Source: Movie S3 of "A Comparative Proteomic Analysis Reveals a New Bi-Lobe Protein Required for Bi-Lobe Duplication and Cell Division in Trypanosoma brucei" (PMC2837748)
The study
The authors compare the proteins of two flagellar preparations from procyclic (insect-stage) Trypanosoma brucei, a single-celled parasite with one flagellum. They pick out a leucine-rich repeat protein, TbLRRP1, and deplete it by tetracycline-inducible RNA interference to test what it does in the cell.

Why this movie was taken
It is one of five sample movies used for tracking individual cells: an uninduced control and RNAi cells at 24, 48, 72 and 96 h after induction. This one shows TbLRRP1-RNAi cells at 48 h. The culture was diluted in fresh medium to about 100,000 cells/ml, and 10 µl was loaded into a hemocytometer chamber and viewed with a 20x objective. It is a single greyscale transmitted-light view with no fluorescent marker; the chamber is ruled with grid lines. The stated rate is one image per second for 1 minute; the file has 38 frames, and the printed clock runs from 0 to about 58.7 s. Scale bar 50 µm.

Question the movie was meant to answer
How do individual cells move, if at all, over about one minute at this time after induction?

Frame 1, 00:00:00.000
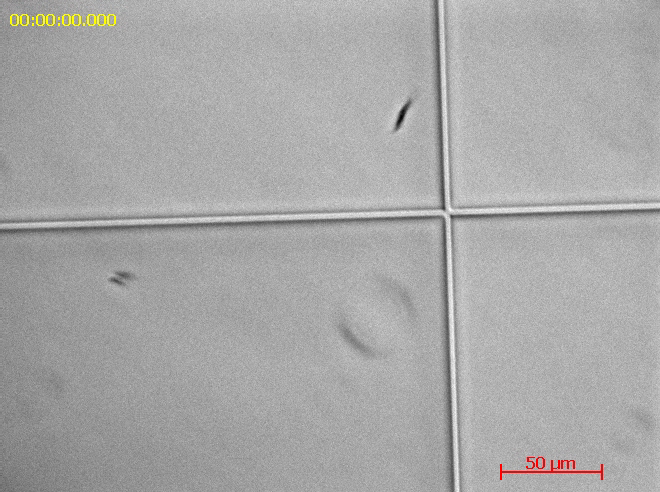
Procyclic *Trypanosoma brucei*, the form that lives in the tsetse midgut, is a slender cell about 20 µm long, held in shape by a corset of microtubules beneath its membrane. Its single flagellum emerges from a pocket near the posterior end and runs forward, attached along most of the body. In normal cells, dynein-driven bends travel mainly from flagellar tip to base, so the cell swims with its flagellar tip leading, twisting as it goes; reversed beats make it tumble and reorient. Useful swimming therefore needs both a working axoneme and proper attachment to the body. Here RNAi has been depleting TbLRRP1 for 48 h, and the test is whether cells can still turn beating into travel.

One sharply focused cell near the grid crossing is slim, tapered and about 18–19 µm long, so it has kept a broadly normal outline. The paired short dark profiles to the lower left could be two cells, a dividing cell, or one cell seen out of focus. The large ring and faint smudges are probably objects at other depths in the chamber. The flagellum is not resolved, and a single frame cannot show whether any cell is swimming, wriggling in place or drifting.

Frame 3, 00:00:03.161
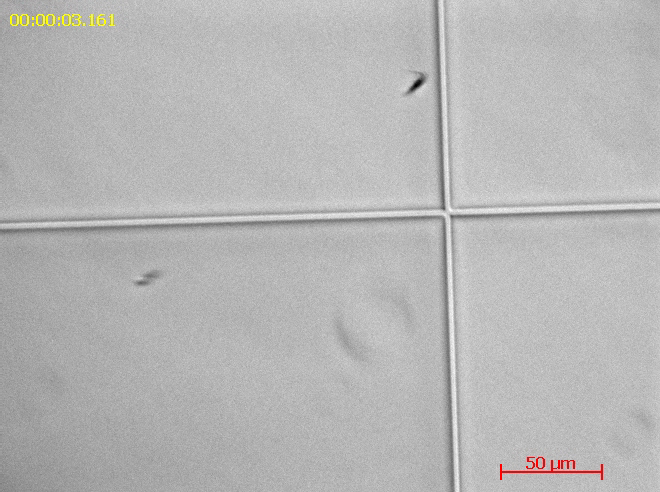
At 48 h of TbLRRP1 depletion, these two cells can still turn flagellar beating into travel. The cell near the grid crossing advances about 17 µm along its long axis in 3.2 s, about 5 µm/s on average, with its finer end leading. That end is probably the anterior, where the flagellum extends beyond the tapering body, so the movement fits normal tip-first swimming. The cell covers most of the distance in the first half, then slows as its thin front end folds back into a hook. That bend could be part of a propulsive wave or the start of a reorientation; at one image every 1.6 s, the beat itself cannot be followed.

The paired profiles move together by about 13 µm, which makes two independent cells unlikely and favours one out-of-focus cell or a joined dividing pair. The large ring and other faint objects stay in place while these two cells move in different directions, which argues against bulk flow.

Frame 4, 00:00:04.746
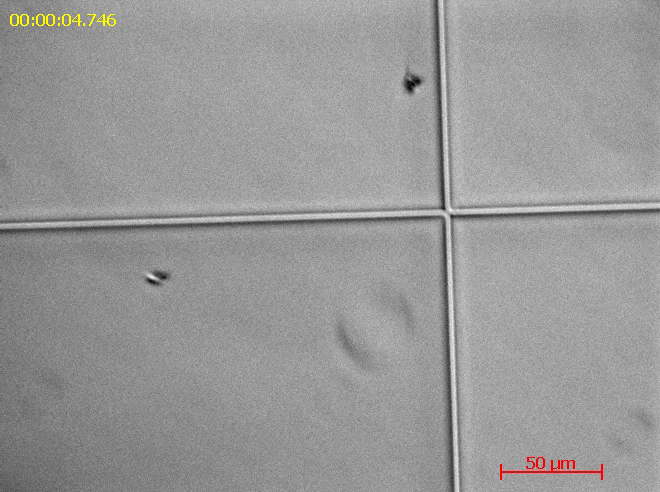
The cell near the grid crossing has switched from travelling to reorienting: its body centre shifts only about 2 µm in 1.6 s, yet its outline changes completely. The tapered body with its folded-back front now looks like a compact clump with a thin process, probably the flagellar tip, pointing away from it. This supports the earlier hook being the start of a turn, and fits a tumble. In other work on procyclic cells, such turns accompany base-to-tip beats that interrupt tip-first swimming. The shortening is probably bending plus tilting toward the viewer, since the microtubule corset bends but would not let the body shrink this fast.

The other cell keeps moving, about 5 µm at roughly 3 µm/s. Its paired dark bands swing to a new angle together and sharpen around a bright centre, favouring one rotating cell near the focal plane, though a dividing pair remains possible. Normal trypanosomes also pause and tumble, so this turn alone does not show a TbLRRP1 defect.

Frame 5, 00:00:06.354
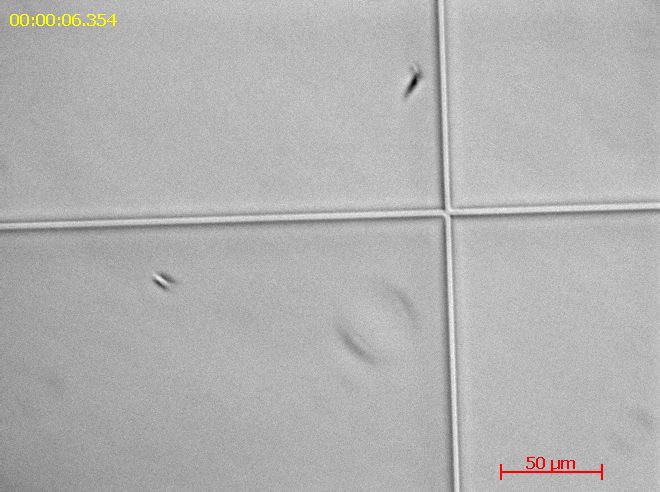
The cell near the grid crossing opens out of its compact tumbling posture but gains almost no ground. Its body is again a slim profile about 16 µm long, while its centre shifts by less than 1 µm in 1.6 s. Regaining its length this quickly supports bending and tilting, rather than real shortening, as the cause of the clumped shape. A fine curl remains at one end, probably the flagellum-bearing anterior, so the flagellum may still be bending without propelling the cell. The new body axis has not yet become a direction of travel.

The other cell moves only about 3 µm, roughly 2 µm/s, slower than before, and its paired bands turn together by perhaps 15°. The large ring, nearly stationary, is made of two opposed arcs that have kept the same diagonal since the start, so it may be another trypanosome well out of focus, not visibly turning; its similar paired pattern favours defocus over division in the lower-left cell. Both tracked cells are now slow, but such pauses also occur in normal cells.

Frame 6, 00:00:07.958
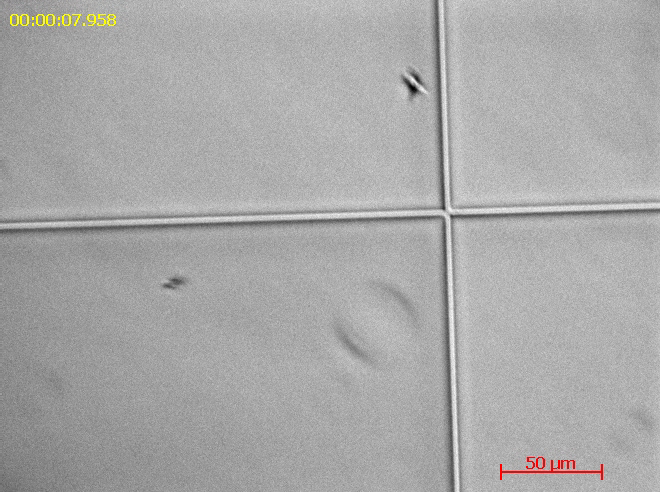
The two cells now part ways: the one near the grid crossing keeps reorienting on the spot, while the lower-left cell travels again. The first cell's centre moves only about 1 µm in 1.6 s, yet its long axis swings through a large angle, from one diagonal to nearly the opposite one. A turn this big with so little progress points to active bending and rolling driven by the flagellum, not passive drift. The axoneme is probably still beating, but its bends are not yet organised into sustained propulsion.

This single cell now shows a bright streak flanked by dark bands, as the other did earlier, which strengthens the defocus explanation and weakens the dividing-pair one. The lower-left cell moves about 5 µm, roughly 3 µm/s, and its bands change angle and lose their bright centre, so it is probably rotating and shifting in depth while it swims. Movement perpendicular to the focal plane would be missed, so this speed is a minimum.

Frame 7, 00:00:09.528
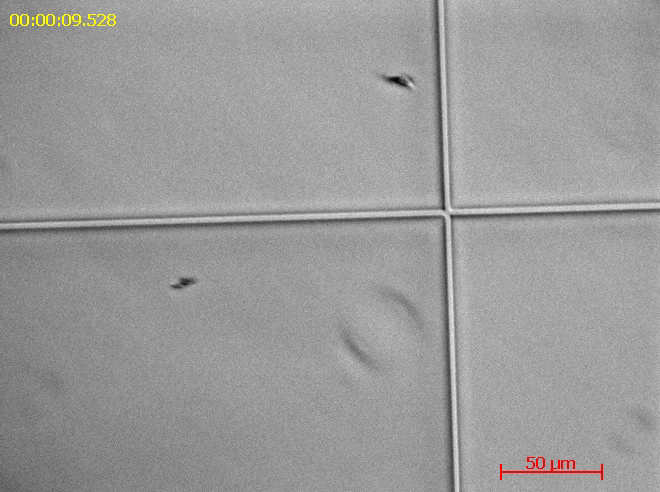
The cell near the grid crossing ends its reorientation and starts travelling again. Its centre moves about 7–8 µm in 1.6 s, up to 5 µm/s, although some of that is the bent body straightening to about 19 µm. A finely tapered end, probably the flagellar tip, points the way it moves, away from the nearby grid line. This stop, turn and new run fits beating reorganised into tip-to-base waves, so at 48 h this cell can still recover propulsion after a tumble.

The lower-left cell advances about 5 µm roughly along its long axis, at about 3 µm/s, with its bands holding nearly the same angle. That resembles a steady run more than its earlier turning.

The out-of-focus ring shifts about 3 µm parallel to its two arcs, while fainter objects stay put. Since a slender cell's arcs lie along its length, it is probably a slowly swimming cell at another depth, though local drift remains possible.

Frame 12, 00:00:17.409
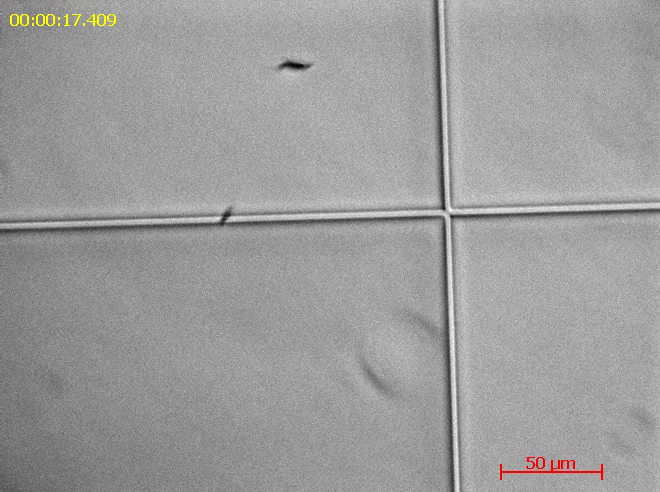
Both tracked cells now sustain directional swimming, so at 48 h of TbLRRP1 depletion their axonemes can still organise many successive beats into propulsion. The cell that had tumbled runs almost straight for about 52 µm in 7.9 s, averaging 6.6 µm/s with no pause. It briefly looks thicker, then becomes a slim, S-curved body about 17 µm long. That fits a helical swimmer rolling as bends travel along it, though the direction of the waves cannot be seen.

The other cell veers toward the grid line early on without stopping and now straddles it, having covered about 39 µm at 5 µm/s along its body axis. It now appears as one compact profile, making a dividing pair unlikely; its short length probably reflects tilt.

The out-of-focus ring advances steadily by about 12 µm, still parallel to its arcs, as a cell swimming along its length would. With other faint objects nearly still, a third swimming cell is more likely than drift. Without the control, normal speed cannot be claimed.

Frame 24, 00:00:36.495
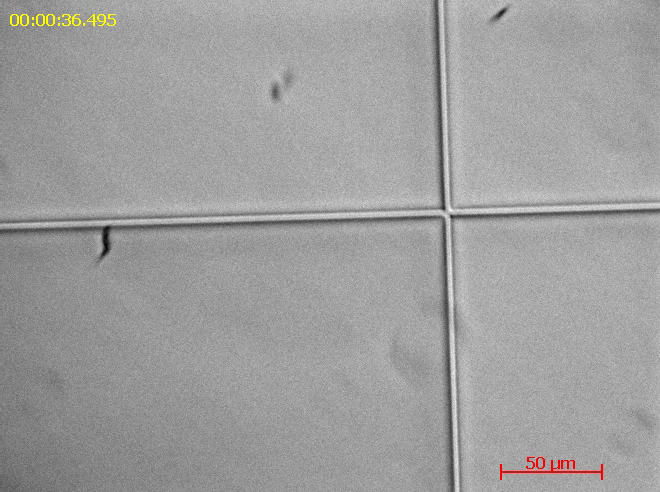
The former tumbler sustains one unbroken run through this whole interval, so its TbLRRP1-depleted axoneme can keep propulsion going for tens of seconds at 48 h. It swims about 135 µm in 19 s, near 7 µm/s and never below about 5.5 µm/s, and reaches the far side of the horizontal grid line as a sharp S-shaped body. Its heading bends by roughly 75° in one smooth arc, with no stop or fold. A steady sideways bias in the beat or in body shape could curve the path like this; a nearby chamber surface is another possibility.

The smaller-looking cell swims away from the grid line at about 3.6 µm/s on a nearly constant heading. Its profile fades and splits into two blurred bands, so it is gradually leaving the focal plane, and its true speed is probably higher than the projected one.

Another slender cell enters from the upper edge beyond the vertical grid line, tapered end first. The out-of-focus ring first advances, then near 27 s fades and moves back by roughly 15 µm in a different direction, while other faint objects stay put, favouring a turning swimmer over drift. Differences in speed between these cells could reflect tilt, normal variation or uneven depletion.

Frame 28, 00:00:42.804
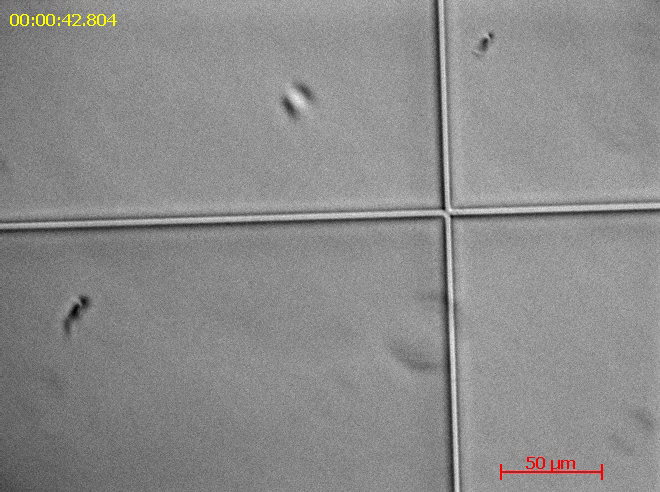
The depleted cells are now in different swimming states: one keeps a productive beat while two others reorient. The former tumbler continues its long run, covering about 37 µm away from the grid line in 6.3 s, near 6 µm/s, with its tapered, probably flagellar, end leading. Its profile straightens from an S to a spindle, then thickens and kinks at the rear as it slows to about 5 µm/s. Rolling, a bend or the start of a move out of focus could produce this, and its continued progress argues against a full tumble.

The paired-band cell creeps forward at under 2 µm/s while its bands swing around, then swims off along their length at about 4 µm/s on a heading turned by roughly 130°, almost back the way it came: a pause, a sharp turn and a new run. The cell beyond the vertical line advances in bursts, about 16 µm net, and becomes compact and kinked, suggesting repeated bending or rolling. The deep ring's arcs swing around with little travel, so that probable swimmer may be turning too. Directional motility thus persists at 48 h but varies from cell to cell; without the control, the pauses cannot be attributed to TbLRRP1 loss.

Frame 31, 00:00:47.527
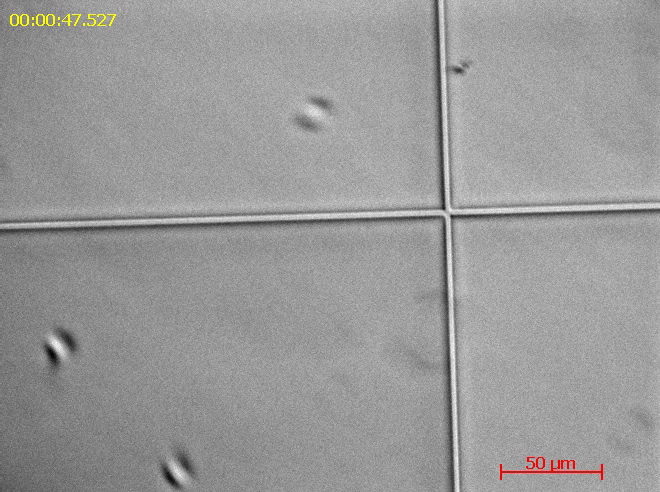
One TbLRRP1-depleted cell breaks off a long productive run to reorient, while others keep swimming. The former tumbler covers a further 18–19 µm in 3.2 s, so its earlier rear kink was not a full tumble; by then it has run without a break for about 36 s and 240 µm. Its profile splits into two dark bands that swing to the opposite diagonal around a bright streak, and in the last 1.6 s it advances less than 1 µm. This is probably a turn out of the focal plane; motion in depth would make the halt look more complete than it is.

The cell beyond the vertical line swims steadily at about 4 µm/s, its bent body turning to follow a curved path, so it can steer without stopping. The paired-band cell slows to about 2.5 µm/s and blurs as its bands rotate and its path bends, and the deep ring fades with little travel. Another cell enters at the lower edge, moving roughly along its bands, which favours swimming over drift. Run-and-turn behaviour thus recurs across several cells at 48 h.

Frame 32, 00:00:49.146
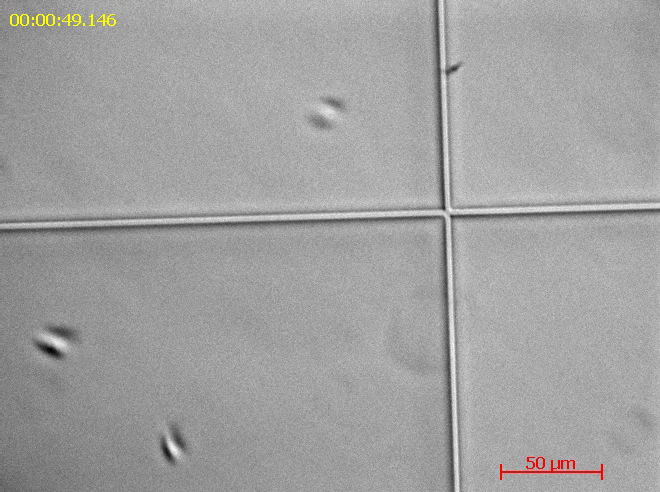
The TbLRRP1-depleted cells remain in mixed swimming states. The former tumbler is still reorienting: its centre moves only about 3 µm in 1.6 s, while its paired bands swing together by roughly 30°. Rotation that outpaces travel for a second interval points to active turning rather than a brief stall, although swimming in depth could still be hidden.

The cell that entered from the lower edge covers about 12 µm, over 7 µm/s, along its bands and without much change in angle. Such a fast run suggests that its axoneme sustains coordinated, propulsive bends, and it strengthens the case for swimming over drift.

The paired-band cell regains speed, from about 2.5 to nearly 4 µm/s, with its bands close to the same angle, so its slowing was transient. The cell beyond the vertical line straightens from a kink and advances about 3–4 µm to the line, which may hide part of its body. These neighbours' different headings and speeds again argue against bulk flow.

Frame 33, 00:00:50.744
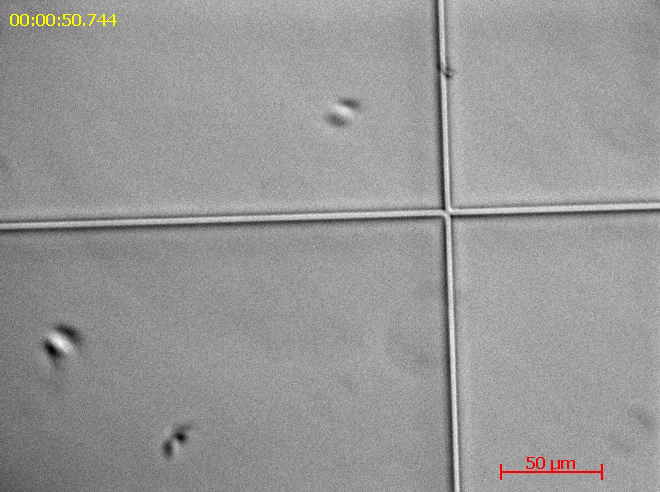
The cell that entered from the lower edge now swaps its fast run for reorientation: its centre advances only about 3 µm in 1.6 s, near 2 µm/s after more than 7 µm/s. Its two long bands become a kinked pair of dark spots with a thin process, probably the flagellar tip, pointing off on a new diagonal. This resembles the first cell's early turn, so its flagellum is probably still bending the body without producing net thrust, though tilting toward the viewer could exaggerate both the shortening and the halt.

The former tumbler's bands swing back by about 15°, undoing half of the previous rotation, while its centre moves about 3 µm, also reversing its previous small shift. Its reorientation now spans three intervals and looks like rocking on the spot rather than one continued rotation. In contrast, the paired-band cell accelerates to about 5 µm/s at nearly the same band angle, as in a sustained run. The fourth cell reaches the vertical grid line, which partly hides it, so its compact shape cannot be read as bending. Each cell thus switches state independently, even beside running neighbours.

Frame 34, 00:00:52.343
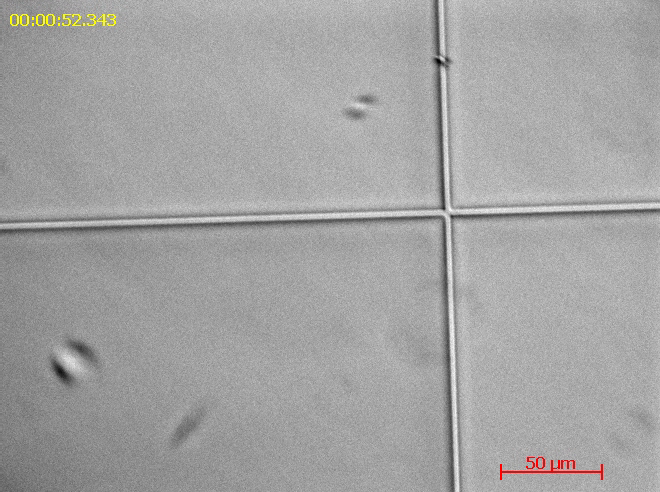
Two TbLRRP1-depleted cells leave reorientation in the same interval, joining a neighbour that was already running, so propulsion is readily regained at 48 h. The lower-edge cell opens from its kinked posture into a slender, blurred spindle, and its centre moves about 8–9 µm in 1.6 s, over 5 µm/s, along the diagonal its thin process had pointed to. That supports the process being the flagellar tip and a return to tip-led swimming; part of the shift is the body straightening, and the blur means it is fast or leaving focus.

The former tumbler, which had managed only 3 µm per interval, covers about 11 µm, near 7 µm/s, roughly along its bands, so its long turn has ended in a new run on a heading not far from its earlier one. The banded cell above the horizontal line continues its run, 8–9 µm at about 5 µm/s. The fourth cell advances about 4–5 µm and now straddles the vertical grid line. The two coinciding restarts are probably chance, since headings differ.

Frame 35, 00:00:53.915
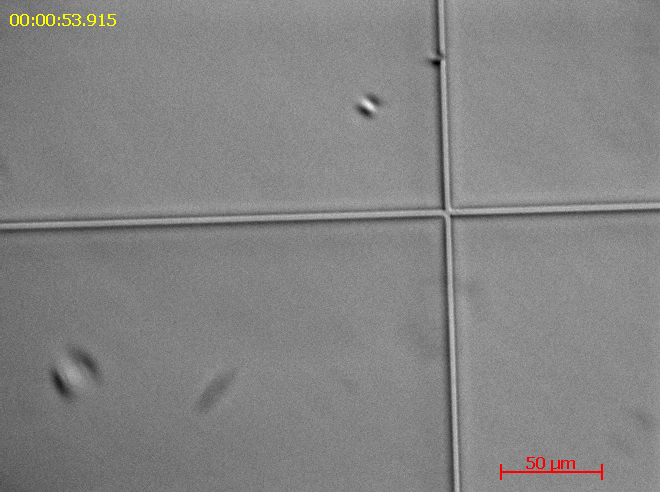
One TbLRRP1-depleted cell now makes the longest single step yet, so at least one axoneme can still drive fast, straight swimming at 48 h. The lower-edge cell covers about 22 µm along its own long axis in 1.6 s, near 14 µm/s, keeping its spindle outline and the heading it took after its turn. That is about twice the earlier run speeds, probably from steady tip-to-base bends with the body lying flat in the field.

The other cells slow, so the former tumbler's restart is not sustained at full speed and independent switching still fits. The banded cell above the horizontal line moves only about 4 µm while its bands swing by 25–30° and become compact and bright-centred, probably a turn or a return toward the focal plane. The one below the line, the former tumbler, continues at about 3–4 µm/s, and its wider-spaced bands suggest movement away from focus. The fourth cell advances about 3 µm and emerges on the far side of the vertical line. Faint background objects hold still, ruling against flow.

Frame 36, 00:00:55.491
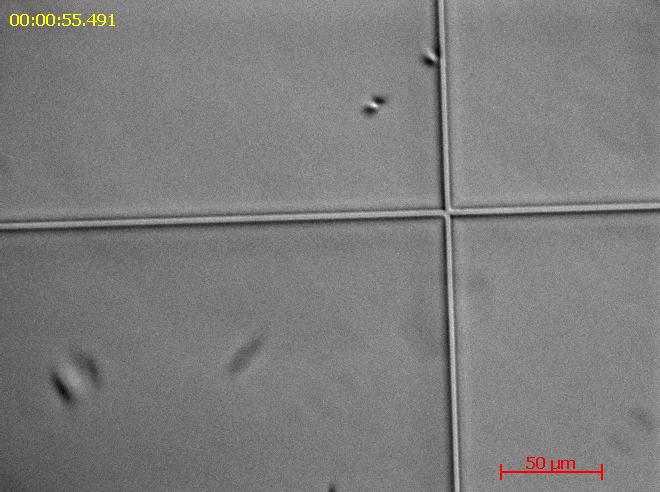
At least one TbLRRP1-depleted cell keeps up an exceptionally fast run, so the previous long step was not a one-off. The lower-edge cell covers about 22 µm in 1.6 s, again near 14 µm/s, along its long axis with little change in heading. Holding that speed for a second interval points to a steady, coordinated beat, probably tip-to-base, rather than a single burst; it also supports this being the same cell, although the flagellum itself is not resolved.

Its neighbours gain little ground. The banded cell above the horizontal line moves only about 3 µm as its compact profile sharpens and opens onto a new diagonal, consistent with a continuing turn near the focal plane. The one below the line slows to roughly 2 µm/s, with its bands at nearly the same angle, so it looks more like a pause than a tumble. The fourth cell shifts about 2 µm as it clears the vertical line. A dark tip at the lower edge may be another cell entering.

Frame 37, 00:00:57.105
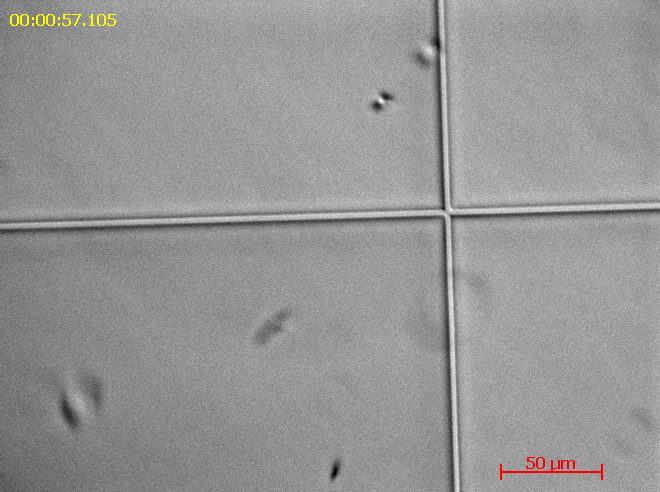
At 48 h of TbLRRP1 depletion, fast propulsion is sustained in one cell and resumes in another. The fast cell covers about 19–20 µm in a third straight interval, near 12 µm/s, on almost the same heading. Its smooth spindle now looks knobbly and slightly wavy, as expected if flagellar bends deform the body as it swims, though blur prevents any wave from being traced.

The banded cell below the horizontal line moves about 12 µm, roughly 7 µm/s and nearly along its bands, which rotate only slightly, so its slowing was a pause rather than a loss of motility. The dark tip at the lower edge proves to be a fifth cell: its leading end advances about 13 µm, near 8 µm/s, and its short, sharp profile suggests tilt.

The compact cell above the line moves about 4 µm, keeping the slow pace of the last two intervals rather than speeding up. The fourth cell moves only about 3 µm while broadening around a bright centre, probably turning or changing depth.

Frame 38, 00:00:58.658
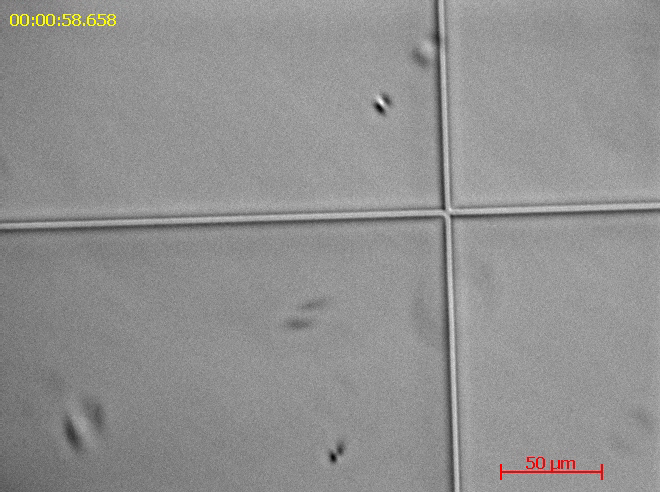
At the end of the minute, the TbLRRP1-depleted cells still split between sustained swimming and near-stationary turning. The fastest cell travels about 16–17 µm in 1.6 s, over 10 µm/s, but its course now veers by about 30° as its spindle becomes two faint bands at a shallower angle. Its axoneme is probably still beating productively while the cell rolls, steers and moves in depth, so it changes course without stopping.

The banded cell below the horizontal line takes another long step, about 10–11 µm at nearly 7 µm/s along its bands, confirming that its earlier pause was brief. The fifth cell advances about 8 µm and resolves into two dark spots, probably by bending or rolling. The compact cell above the line shifts less than 2 µm as its bands reorganise around a bright streak, so it is still turning or swimming in depth. The fourth cell barely moves. Directional motility therefore persists at 48 h, though a subtle defect would need comparison with the control.

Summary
A procyclic trypanosome swims by bending one attached flagellum. In other work, tip-to-base waves drive forward runs, and a switch to base-to-tip beating starts a tumble [PMC9536576]. At 48 h of TbLRRP1 depletion, several cells still alternated runs and turns. One cell ran at about 5 µm/s (0–3 s), folded and reoriented almost on the spot (about 4.7–8 s), then swam without a break from 9.5 to 46 s, about 240 µm at 6.6 µm/s, curving through one wide arc. It stalled and rocked for about 5 s, then ran again from 52.3 s with one slow interval. A second cell swam at mostly 2–5 µm/s all minute and made one sharp turn of about 130° near 40 s. Both can be followed continuously. A defocused ring, probably a deeper cell, swam slowly and changed direction near 27 s. A cell entering from the lower edge paused at 50.7 s, then covered about 80 µm between 52.3 and 58.7 s. Near-stationary background objects and differing headings argue against bulk flow. Waves were never resolved.

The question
Largely answered for these cells. They move: they make directional runs, mostly at 3–8 µm/s and up to about 14 µm/s in one cell, interrupted by pauses and turns. Motility is therefore not abolished at 48 h. It is not obviously reduced either. The two cells followed all minute averaged about 5.7 and 3.5 µm/s, against about 3.3 and 3.6 µm/s for two cells in the control movie and 5.4 µm/s for one at 24 h. One cell each at 72 and 96 h averaged under 3 µm/s; the 72 h cell ended only about 54 µm from its start after a 167 µm path. So a loss of directional swimming probably comes after 48 h. With one or two cells per movie, depth lost and depletion level not shown, this is a hint and not a measured difference.

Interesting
First, swimming looks intact two days into depletion. Other work links TbLRRP1 loss to failed duplication of the basal body, flagellum attachment zone and related structures [PMC4695855]. Cells carrying a flagellum built before depletion might therefore swim normally until division goes wrong. I am fairly confident in the swimming, not in this cause; tracking cells with old and new flagella separately marked would test it.

Second, one cell averaged about 13 µm/s for 6 s, roughly twice most other runs; in three-dimensional tracking, swimming phases peaked near 6–7 µm/s and tumbling near 3–4 µm/s [PMC3358310]. This could reflect uneven depletion, normal variation or less tilt. Confident in the speed, but not the cause; three-dimensional tracking with single-cell TbLRRP1 staining could separate these.

Third, reorientation took two forms: turning nearly in place (4.7–8 s, 46–51 s), or curving while swimming, as in the 36 s arc. These might reflect beat reversal and a lasting asymmetry in the beat, respectively. I am moderately sure of the behaviours, but the mechanism is a guess. High-speed imaging at hundreds of frames per second would show wave direction. Neighbours switched state independently, which suggests internal control.

